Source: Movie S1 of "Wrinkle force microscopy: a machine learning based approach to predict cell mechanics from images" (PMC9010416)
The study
The authors culture cells on a soft silicone (PDMS) substrate whose plasma-hardened surface can wrinkle reversibly under cell-generated forces. They train a generative adversarial network on paired images and traction force microscopy measurements, mainly from A7r5 rat smooth muscle cells, to estimate forces from microscope images.

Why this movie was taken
It is a sample of the force estimation applied over time to a mouse embryonic fibroblast (MEF). No drug or genetic treatment is mentioned. The substrate is CY 52-276, parts A and B mixed 1.1:1. Single panel: the grayscale background is the microscope image (phase contrast optics in the methods). Magenta lines are most likely the substrate wrinkles extracted by software; the movie legend does not define them. Arrows give the direction of the estimated traction on a grid, and their colour gives its magnitude (colour bar 0 to 200 Pa, blue low, red high). Frames are 5 min apart; 25 frames, no printed clock. Scale bar 20 µm.

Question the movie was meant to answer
How do the wrinkles and the estimated traction forces (size, direction, location) behave over time as the cell is filmed?

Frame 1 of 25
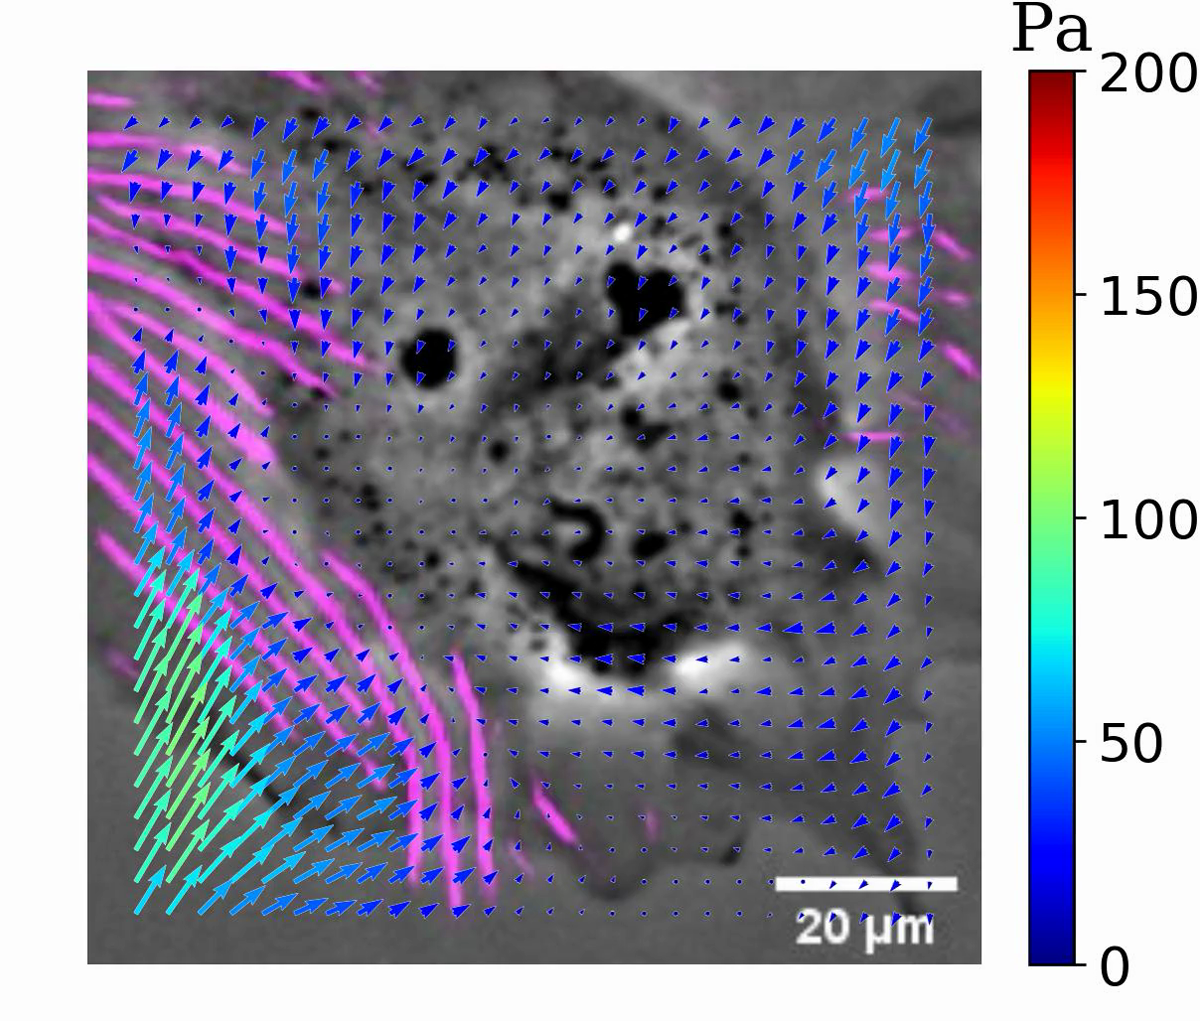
A mouse embryonic fibroblast is spread on soft silicone and pulling on it. In fibroblasts generally, myosin II slides actin filaments in stress fibres and the cortex, and integrin-based focal adhesions pass that tension to the substrate. Here the stiffened surface skin buckles where it is compressed, so wrinkles report contraction without a label, and the network converts the image into estimated traction. Actin, myosin and adhesions are not themselves visible. With no treatment mentioned, the movie probes how a cell's own contractility shifts over about two hours.

At the start the fibroblast is already contractile, and unevenly so. Long, closely spaced wrinkles crowd one flank and bend around it, inside a thin lamella, while only short ones lie beyond the opposite flank. The strongest estimated traction, roughly 80 to 100 Pa, sits at the outer side of the long wrinkles and points across them toward the cell, as expected if the pull compresses the skin and folds it at right angles. Traction is weak beneath the granular, vesicle-rich cell body, which fits force being transmitted mainly at peripheral adhesions. Nearly half of the strongest estimate lies beyond the visible lamella edge, on bare substrate where this cell cannot pull, so its exact position is approximate. The opposite flank reaches only about 50 Pa, directed partly along the edge, so the balancing forces may lie partly outside the mapped area or be underestimated.

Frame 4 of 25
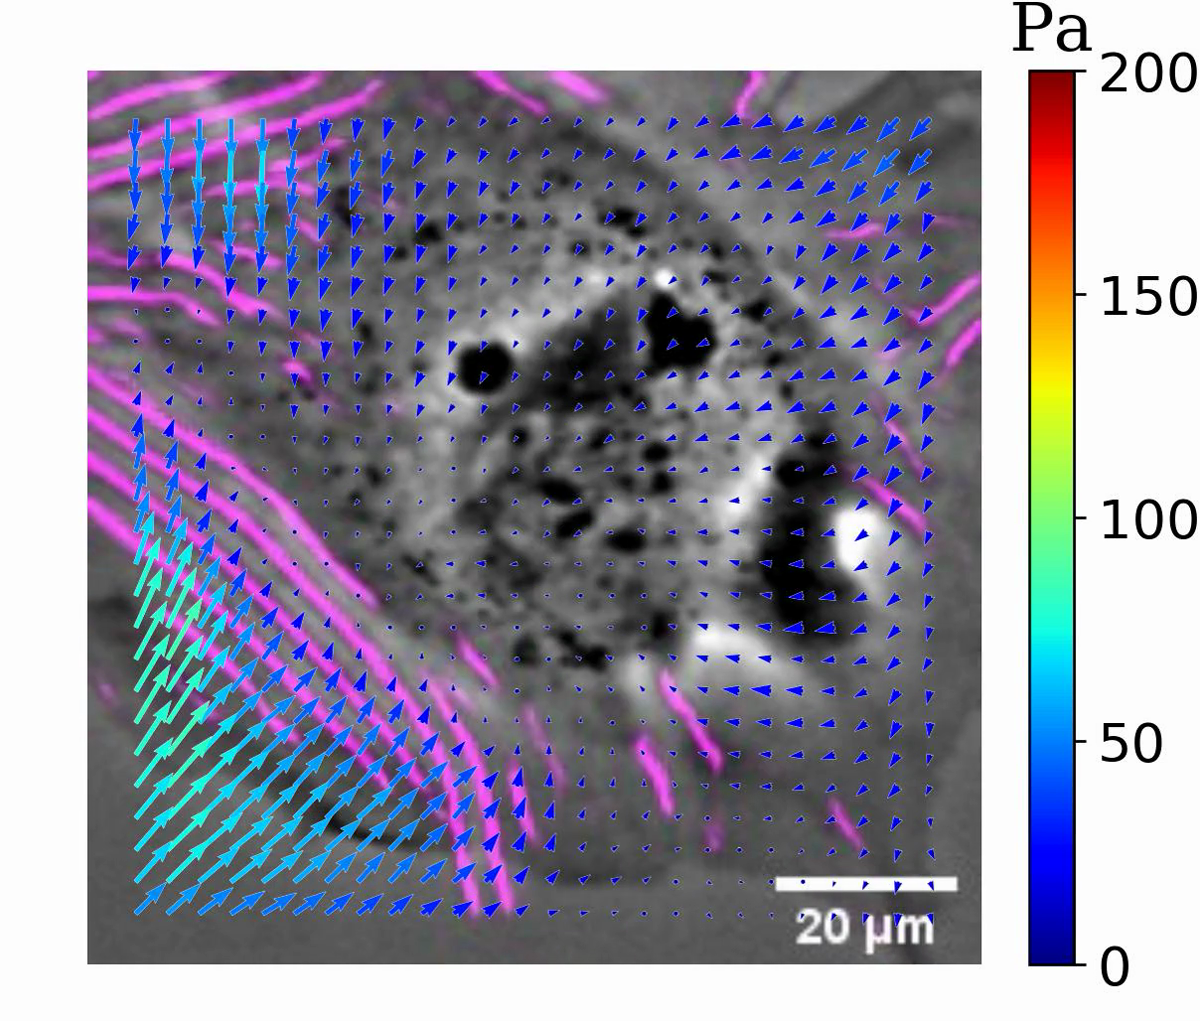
The fibroblast is redistributing its pull rather than relaxing or contracting as a whole. On the heavily wrinkled flank, the continuous fan of folds has split: the lower bundle persists, the middle folds shorten or fade, and by this frame new folds curve across the upper end. Estimated traction follows, easing from about 100 to 80–85 Pa outside the lower bundle and reaching about 60 Pa at the upper end, pointing inward. Fading folds mean local compression is relieved, probably because some adhesions or stress fibres release while others take load. The opposite flank's traction merely fluctuates.

The cell body is also remodelling. Its large vacuole-like inclusions shift 5–6 µm, mostly away from the heavily wrinkled flank, by unequal amounts, so drift alone cannot explain it. The thick, phase-dark ridge at its lower margin disperses while a similar one builds on the opposite flank, perhaps ruffling or local bulging. Below, the lobed lamella smooths and short wrinkles appear, suggesting new pulling there, although the estimated traction stays low.

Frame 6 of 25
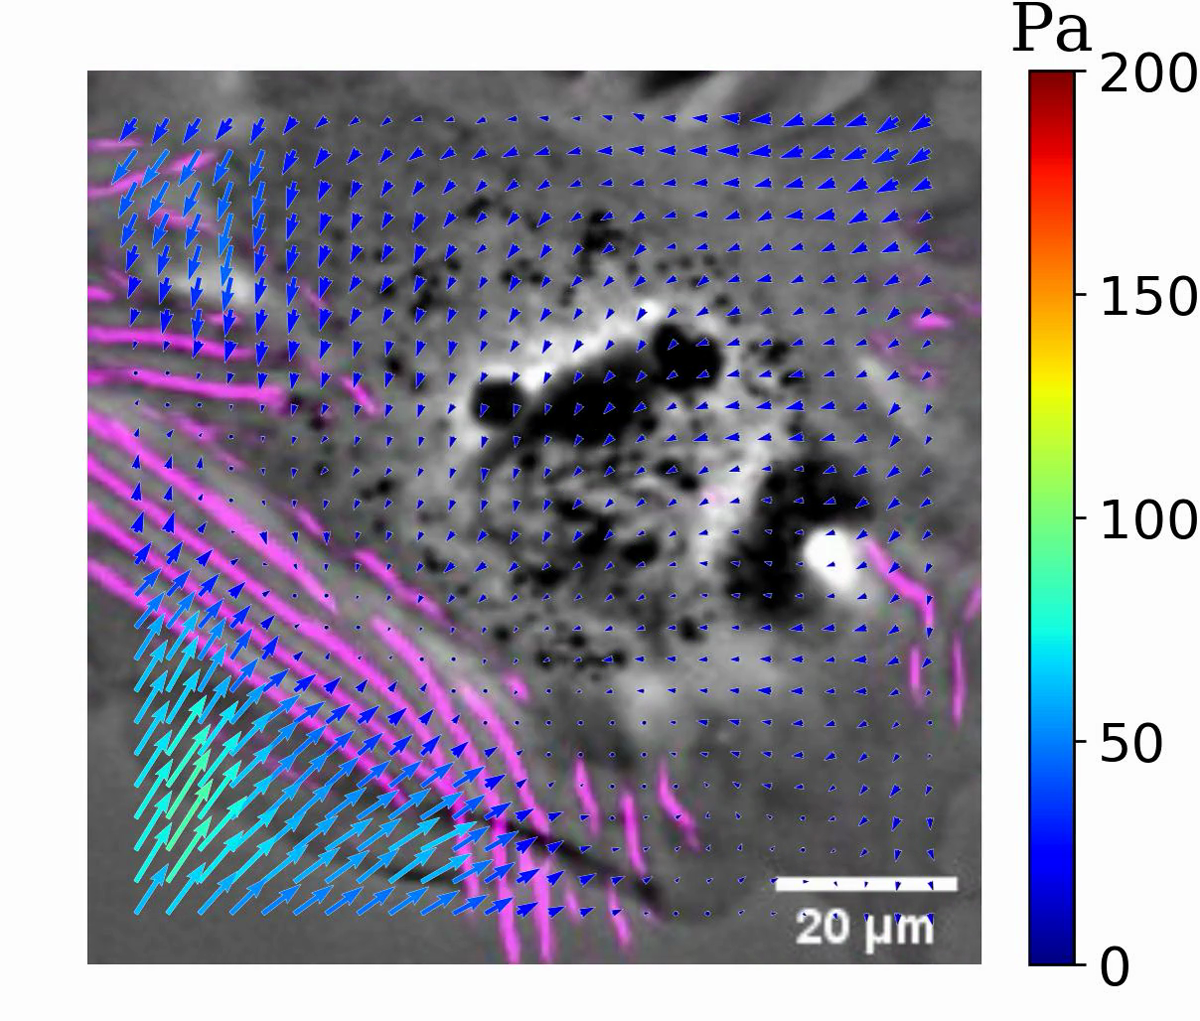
The fibroblast keeps its main anchor on the heavily wrinkled flank and relaxes the new pull at its upper end. The folds that had newly curved across that end thin out step by step, and estimated traction there falls from about 65 to 45–50 Pa, close to its level at the start, so that extra load was short-lived. Below it, two middle folds lengthen and the lower bundle holds and reaches farther along the lower margin, where the short folds persist. This suggests tension is concentrating there, probably as adhesions at the upper end weaken. Peak traction outside the bundle rises to roughly 110 Pa, then returns to about 90, so there is no net strengthening.

The opposite flank's pull is also brief: two folds and about 50 Pa appear, then vanish, and short folds form lower down. The cell body keeps remodelling. The large inclusions shift 3–4 µm toward the lower margin, the phase-dark ridge on that flank becomes compact and then spreads out, and the zone between the inclusions darkens, perhaps as cytoplasm thickens there.

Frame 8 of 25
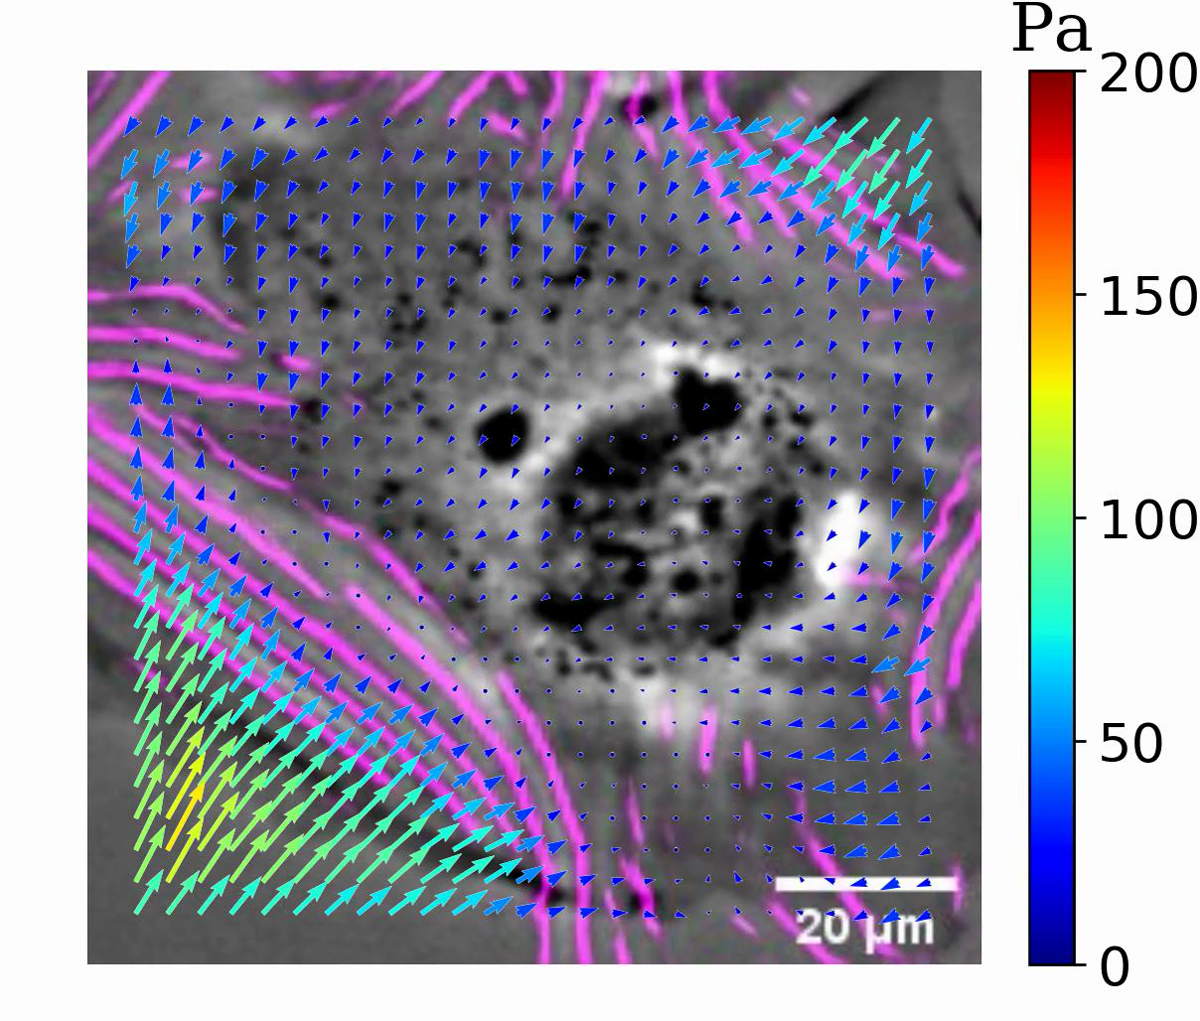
The fibroblast now contracts harder on several sides at once, so this is a net strengthening and no longer a shift of load from place to place. Within five minutes, estimated traction outside the main bundle jumps from about 85–90 to 145–150 Pa, then eases to about 130. The opposite flank engages next: faint oblique folds at its upper end become a strong set, and traction there reaches about 85 Pa, pointing back toward the main anchor. Longer folds also line that flank lower down, so the pull I called brief has returned. These opposed forces fit a cell shortening against adhesions at both ends, probably through a rise in myosin activity. Folds appear along the upper margin too, though unmarked streaks were already visible there, and a neighbour outside the field could contribute.

The large inclusions shift another 4–5 µm toward the lower margin, and the dark zones around the cell centre draw into a compact, rounded mass, perhaps squeezed by this contraction.

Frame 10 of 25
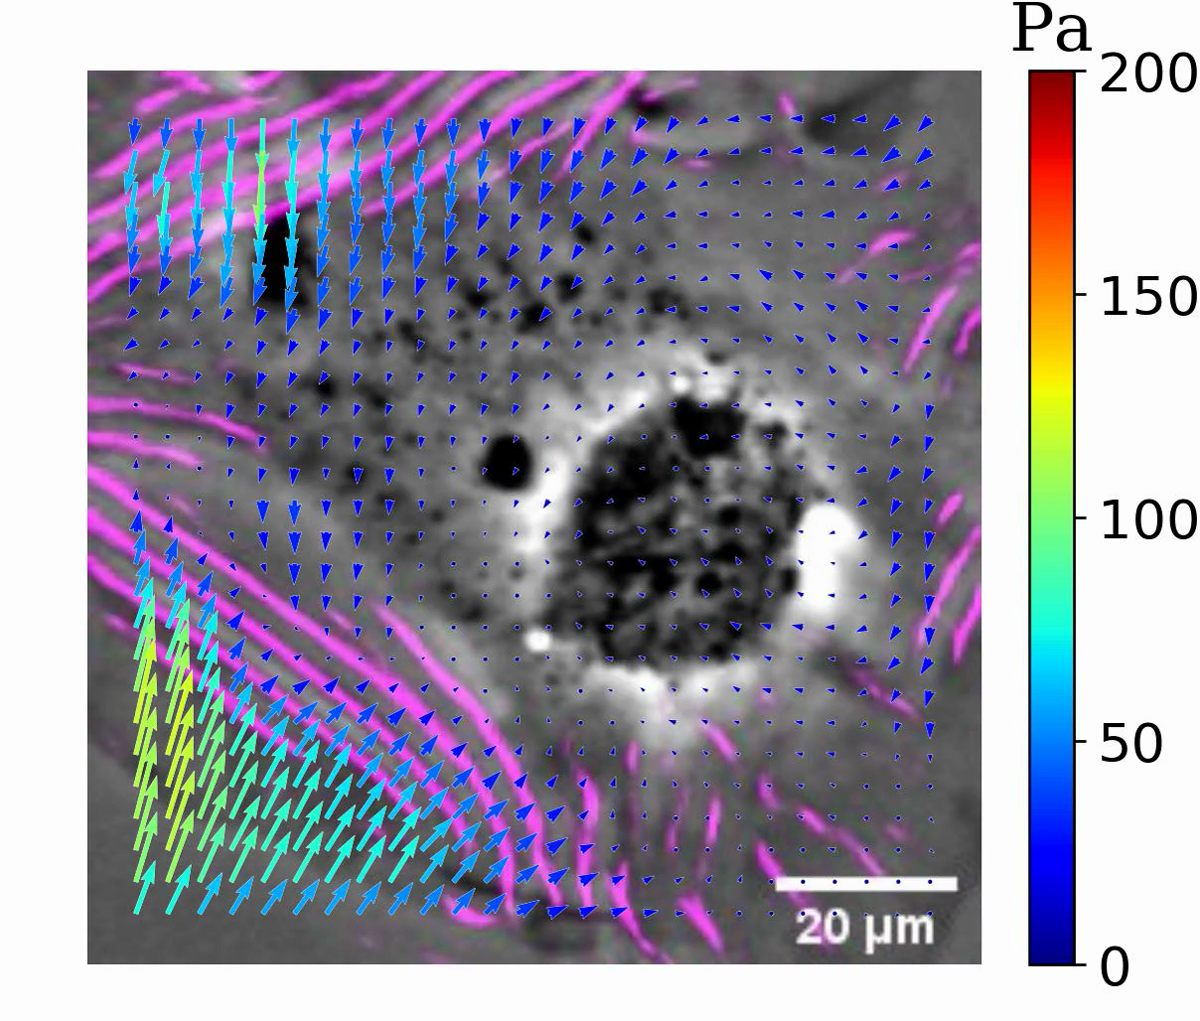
The fibroblast swings its main counter-pull from the opposite flank to its upper end within five minutes. The oblique folds on the opposite flank vanish and traction there drops from about 85 to 30–40 Pa, probably because adhesions or stress fibres let go. Meanwhile, thick folds sweep across the upper end, where traction jumps to about 110 Pa and then eases, mostly to 50–75 Pa. So the pull on the opposite flank was transient, and the upper end, where folds had thinned, has been re-engaged.

The main anchor still pulls at about 115–120 Pa, but its traction has turned toward the new site, as expected if tension now runs between the two. The middle folds between them shorten.

Granules withdraw several micrometres from the new folds, suggesting that the upper cytoplasm is being drawn inward. The central mass becomes rounder inside a more complete phase halo, probably because the cell body is thickening. A dark patch deepens beside the folds, perhaps a ruffle or a deep substrate fold.

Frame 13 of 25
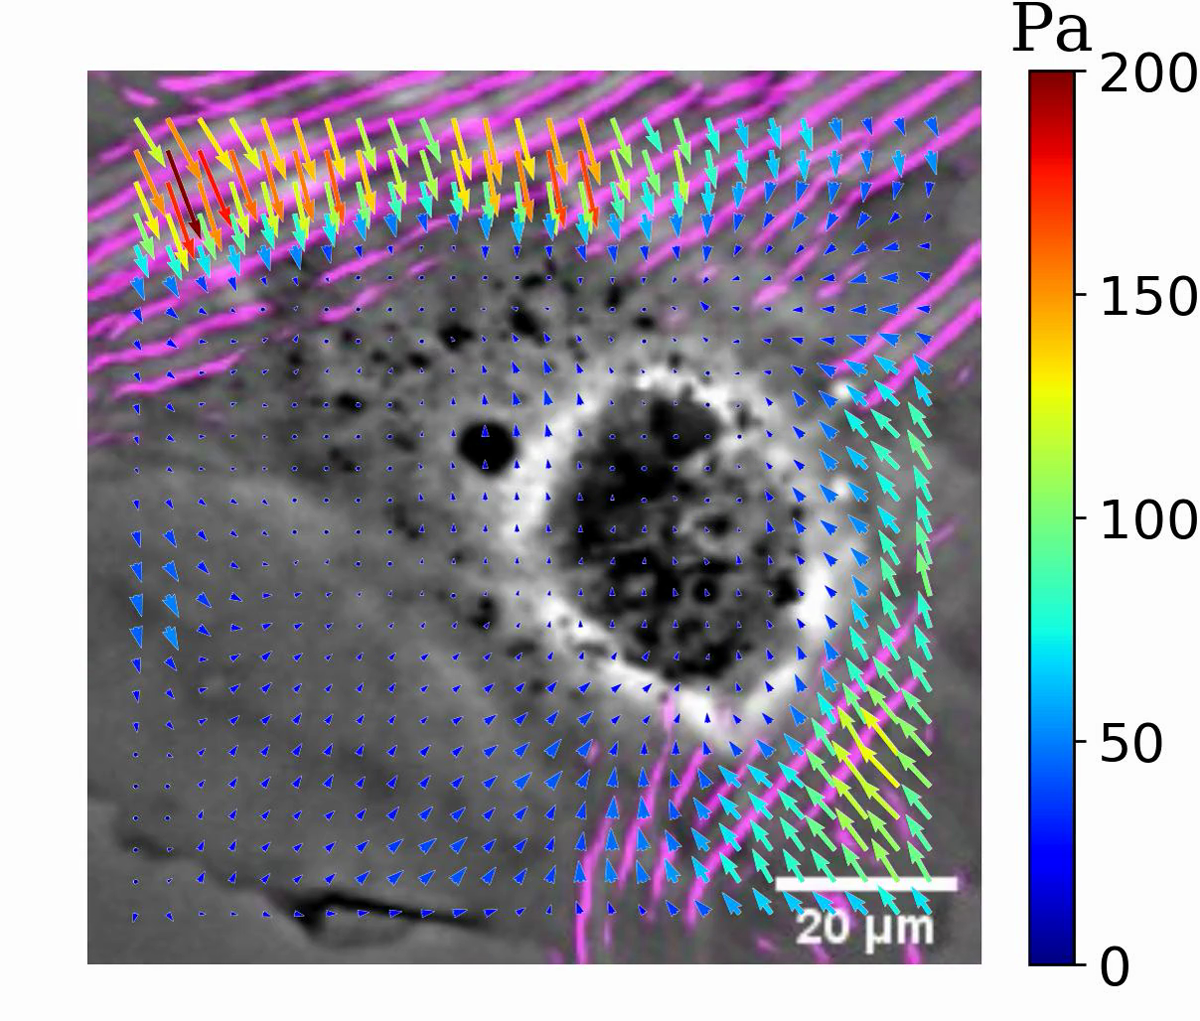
The fibroblast pulls hardest just before the tension on its main anchor collapses. The upper end leads, climbing from about 110 Pa to 170–190 Pa; the anchor then follows from about 120 Pa, and both reach the 200 Pa ceiling together. This paired rise supports tension running between the two sites, although the anchor's folds have by then lost about a third of their extent, so its last surge rests on the estimate. Within the next five minutes every fold there disappears and traction falls to about 50 Pa or less.

The cell does not retract there. Its lamella stays spread, and the edge moves about 6–8 µm outward during this interval, probably as the compressed substrate unfolds and perhaps as the lamella protrudes. Detached peripheral adhesions should instead let the edge pull back, so the tension was more likely lost inside the cell, through stress-fibre failure or local myosin shutdown. In other work, force rises just before a stress fibre gives way and then drops at its adhesions [PMC3749209], and lowering contractility makes fibroblast edges protrude [PMC4766498].

The pull is rerouted rather than lost. The upper margin still reaches 150–200 Pa, while new oblique folds form at the lower part of the opposite flank, where about 80–120 Pa points back toward the cell. The large inclusion moves about 3 µm toward the upper end, consistent with the changed force balance, and the halo around the cell body becomes nearly continuous, suggesting it remains thick and rounded.

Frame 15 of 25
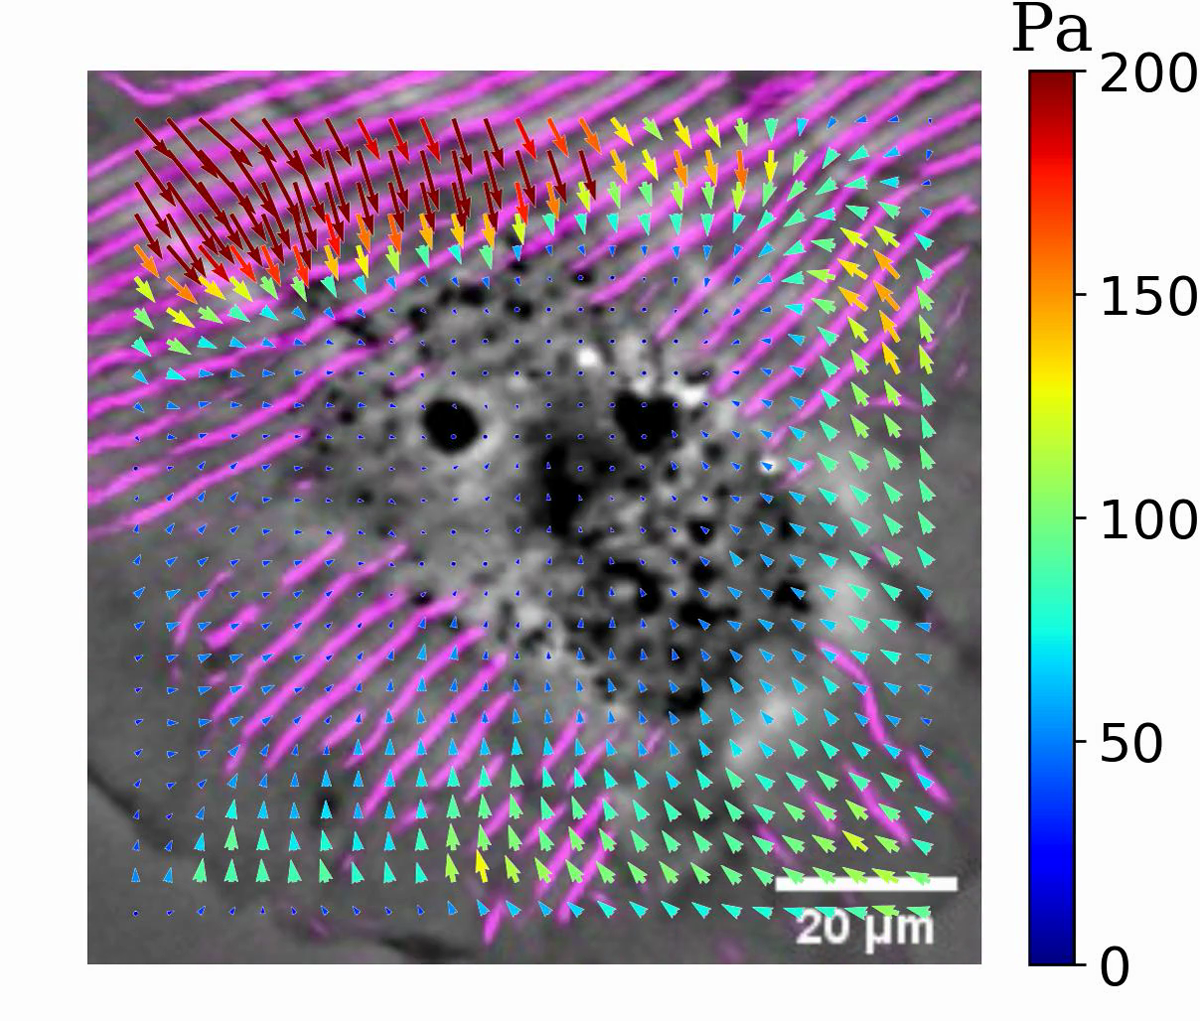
The fibroblast now contracts harder over a wider area, which supports a rerouted pull after the main anchor let go. Along the upper margin, traction that had reached 150–200 Pa in places saturates the 200 Pa scale over a broad stretch nearest the lost anchor, so its true peak is unknown. The counter-pull spreads too: the upper part of the opposite flank rises from below 50 to about 150 Pa, and the lower margin from below about 60 to 80–120 Pa, both pointing inward. Faint folds beside the cell body lengthen into a dense oblique set, yet traction over them stays low. They probably record compression between the opposing pulls rather than strong local anchoring.

The cell body's rounding was temporary: its halo breaks up and granules spread out, suggesting that it flattens as peripheral tension rises, although a focus change could contribute. Both large inclusions move about 4–5 µm toward the former anchor flank, perhaps dragged by the reorganizing cytoskeleton.

